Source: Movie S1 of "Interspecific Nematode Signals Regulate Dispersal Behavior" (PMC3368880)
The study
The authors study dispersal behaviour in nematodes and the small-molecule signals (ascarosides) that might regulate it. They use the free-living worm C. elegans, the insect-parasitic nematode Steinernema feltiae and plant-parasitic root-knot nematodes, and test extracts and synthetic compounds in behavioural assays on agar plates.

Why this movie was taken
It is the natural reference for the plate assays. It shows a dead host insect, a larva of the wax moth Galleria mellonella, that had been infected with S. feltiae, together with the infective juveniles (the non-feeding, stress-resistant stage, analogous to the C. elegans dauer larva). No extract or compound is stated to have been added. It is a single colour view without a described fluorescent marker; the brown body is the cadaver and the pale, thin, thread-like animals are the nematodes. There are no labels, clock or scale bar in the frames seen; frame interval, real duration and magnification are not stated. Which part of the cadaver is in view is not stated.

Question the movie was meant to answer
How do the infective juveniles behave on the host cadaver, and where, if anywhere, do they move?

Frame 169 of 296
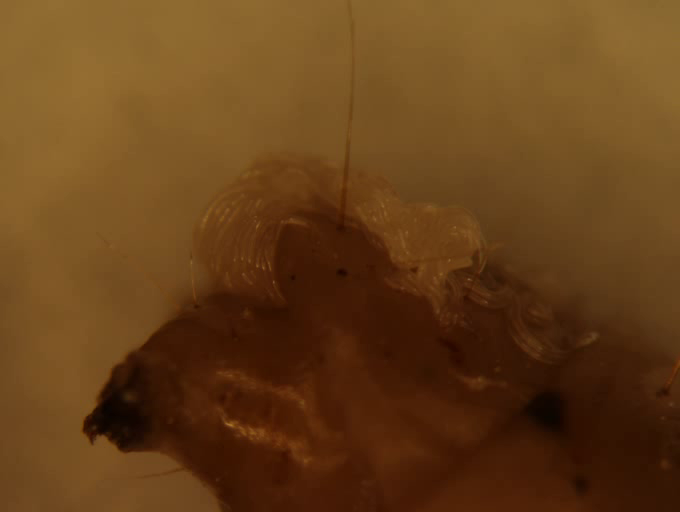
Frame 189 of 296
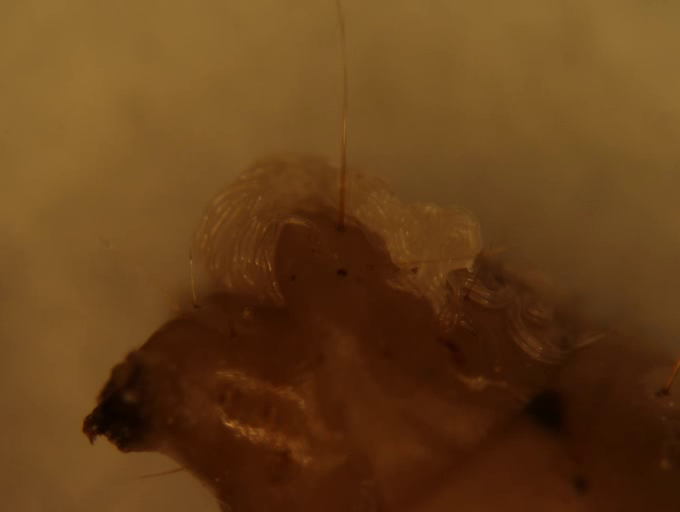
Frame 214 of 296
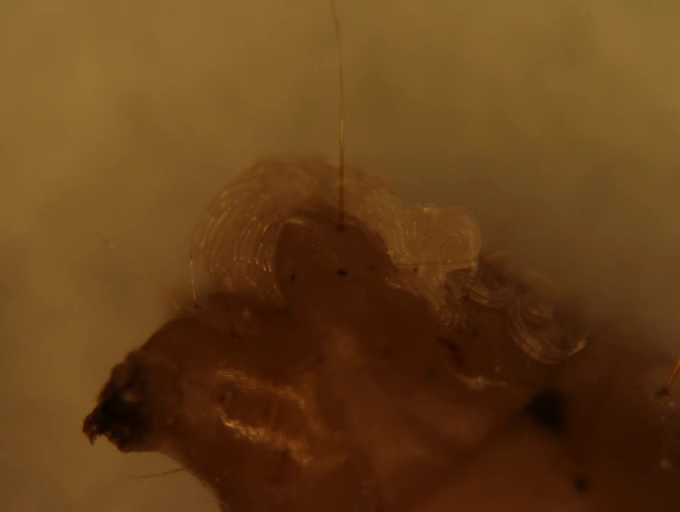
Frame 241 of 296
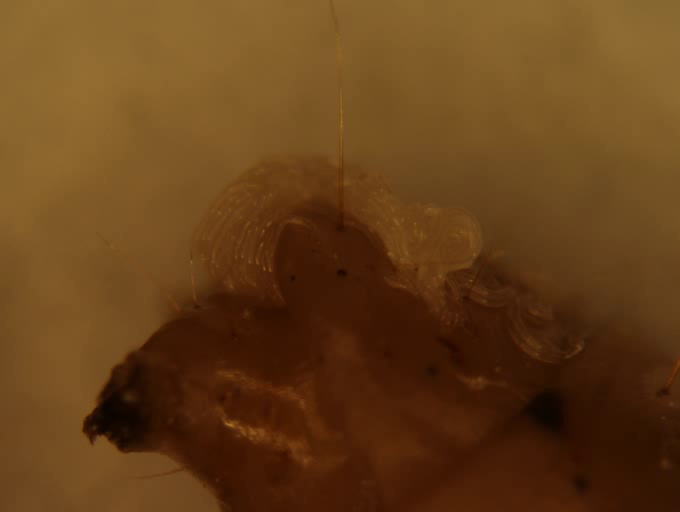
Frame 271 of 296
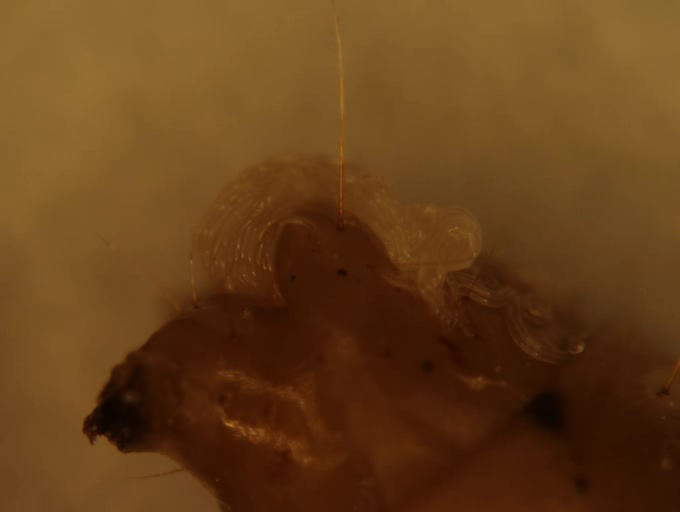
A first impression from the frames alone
The lobe changes from an irregular, fraying tuft into a smooth knob with nested, loop-like worm curves. In frames 1-60 the lobe has a ragged outline and streaks fanning in several directions. After the edge juvenile folds in (169-189) the outline rounds, and from about 203 nested curved lines form a loop that persists to 296, with a bright pocket near its outer side late on. The notes describe the loop but treat it as static packing. The sequence suggests a transition from outward-pointing bodies to bodies coiled around a centre. Inference: long flexible worms confined in a film may wrap into a closed loop, either by capillarity or by continued crawling along the curved rim. A coiled knob could cut water loss or hold juveniles back before dispersal. Whether worms circulate is not visible.

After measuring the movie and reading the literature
A loose worm folds in, rounding the clump
On one dead caterpillar, a young worm sticking out of a clump touches the clump and comes free once, then later lies down along its edge and stays there until the movie ends, filling a notch so that an already curved bundle looks like a smooth round knob.

What causes the folding cannot be tested in this movie, and everything below rests on one lobe and one projecting worm.

Juveniles of S. feltiae sit on the front of a dead wax-moth larva in two pale masses. The first reader saw the smaller one turn from a frayed tuft into a smooth knob of nested loops.

The end state is real. Late in the movie the lower-right rim is smooth (radius SD 0.8-0.9 px, from 2.1-2.8 px in frames 57-160) and a dark notch of about 67 pixels has gone. Line order on the outer rim climbs from 0.28 to 0.86. Drift is below half a pixel.

The story told about it needs correction. Curved nested lines are visible in the upper lobe by frames 10-20. The outline was fairly smooth at the very start, and the notch opened before it closed. The visible rounding is mainly one worm: from about 165 it sweeps down, bridges the notch, keeps a short free tip until about 215 and lies flush by 222-230.

One measurement went against my first reading, that this worm explains nearly everything. With the worm and the dark edge masked, order inside the lobe still rises, from 0.26 to 0.53 around one centre; 1.7% of random centres rose as much. The inner lower-right rises from 0.08 to 0.68. Around another centre there is no clear rise (0.03 to 0.13; 27% of controls), and the centres were chosen after looking. A coarser control was not significant, and contrast there halves. So neighbours may have settled into a more complete ring, but a change in visibility is not excluded.

The same worm made an earlier contact. Its tip met the lower corner at frames 26-27, formed an arch over a dark gap, stayed nearly still for about 27 frames and was free in frame 54, with no jump elsewhere. A bent body held by adhesion would behave so; an active flick might too. That is one release and one capture.

Capillary adhesion in a liquid film is my favoured mechanism at about even odds; the film is not seen. The nearest paper I opened reports water surface tension holding C. elegans dauers in aligned bundles against their muscles. What remains new is small: the same kind of event on an insect host, in a nested lobe, once. After frame 200 the worms do not circulate.

The source paper cites the movie only as natural dispersal; Fig 1A does not resolve the lobe, and Figs S1-S3 do not show it. The two plate movies cannot test it. Water saving and delayed departure are speculation. A useful test would film many lobes with a clock at set humidities, with and without immobilised worms, counting touches that release and touches that merge.

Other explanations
1) The whole lobe goes from outward-pointing to coiled bodies (first reader), about 15% in full form; a weaker form, neighbours rearranging into a more complete ring as the worm folds in, about 45% and compatible with the best explanation. For: masked inner order rises. Against: upper arcs early, only one projecting worm, no rise about (240,458), borderline coarse control. 
2) Active crawling or bending along the rim without adhesion, about 40%. For: active sweep and shortening free length. Against: no circulation afterwards; the 53-54 release is abrupt. 
3) Visibility change (focus, glare, codec) explains the inner order rise, about 35% for the inner part only. For: gradient energy halves there and lobe focus variance falls. Against: cuticle focus steady; notch filling is geometric. 
4) A functional knob that saves water or delays dispersal: untested, under 5%.

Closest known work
Nearest: PMC6379388 (opened, passages read). C. elegans dauers form bundles, attach by surface tension of surrounding water against muscle force, align, and at high humidity collapse to aggregates with fluctuating protruding edges. Same: alignment, attachment, edge protrusions. Left as new: S. feltiae on its host, a nested curved lobe, and one touch-release-then-merge sequence (n = 1). 
PMC3000325 (opened, passages): root-knot juveniles form spherical clumps over days; it cites desiccation clumping in some Heterorhabditis. Differs in scale and medium. 
PMC10940270 (opened, passages): S. feltiae aggregation in sand after mass emergence; no worm-scale geometry. 
Searches for worms or fibres coiling in drops found nothing closer; one last search was refused for quota.

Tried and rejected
Circulation in 201-290: rejected with a positive control. Splice or camera jump at 53-54: rejected. Drift or refocus as cause of the outline change: rejected. My first claim that one worm explains most of the ring order: narrowed to the outline after masking. Activity loss in the lobe: not shown (0.69, 0.70, 0.66, 0.81, 0.65, 0.61 over six epochs; background 0.35-0.38). Similarity to the final pattern rises in the upper half from 0.11 to 0.74: rearrangement, glare and nearness in time not separated. Real units: unavailable.

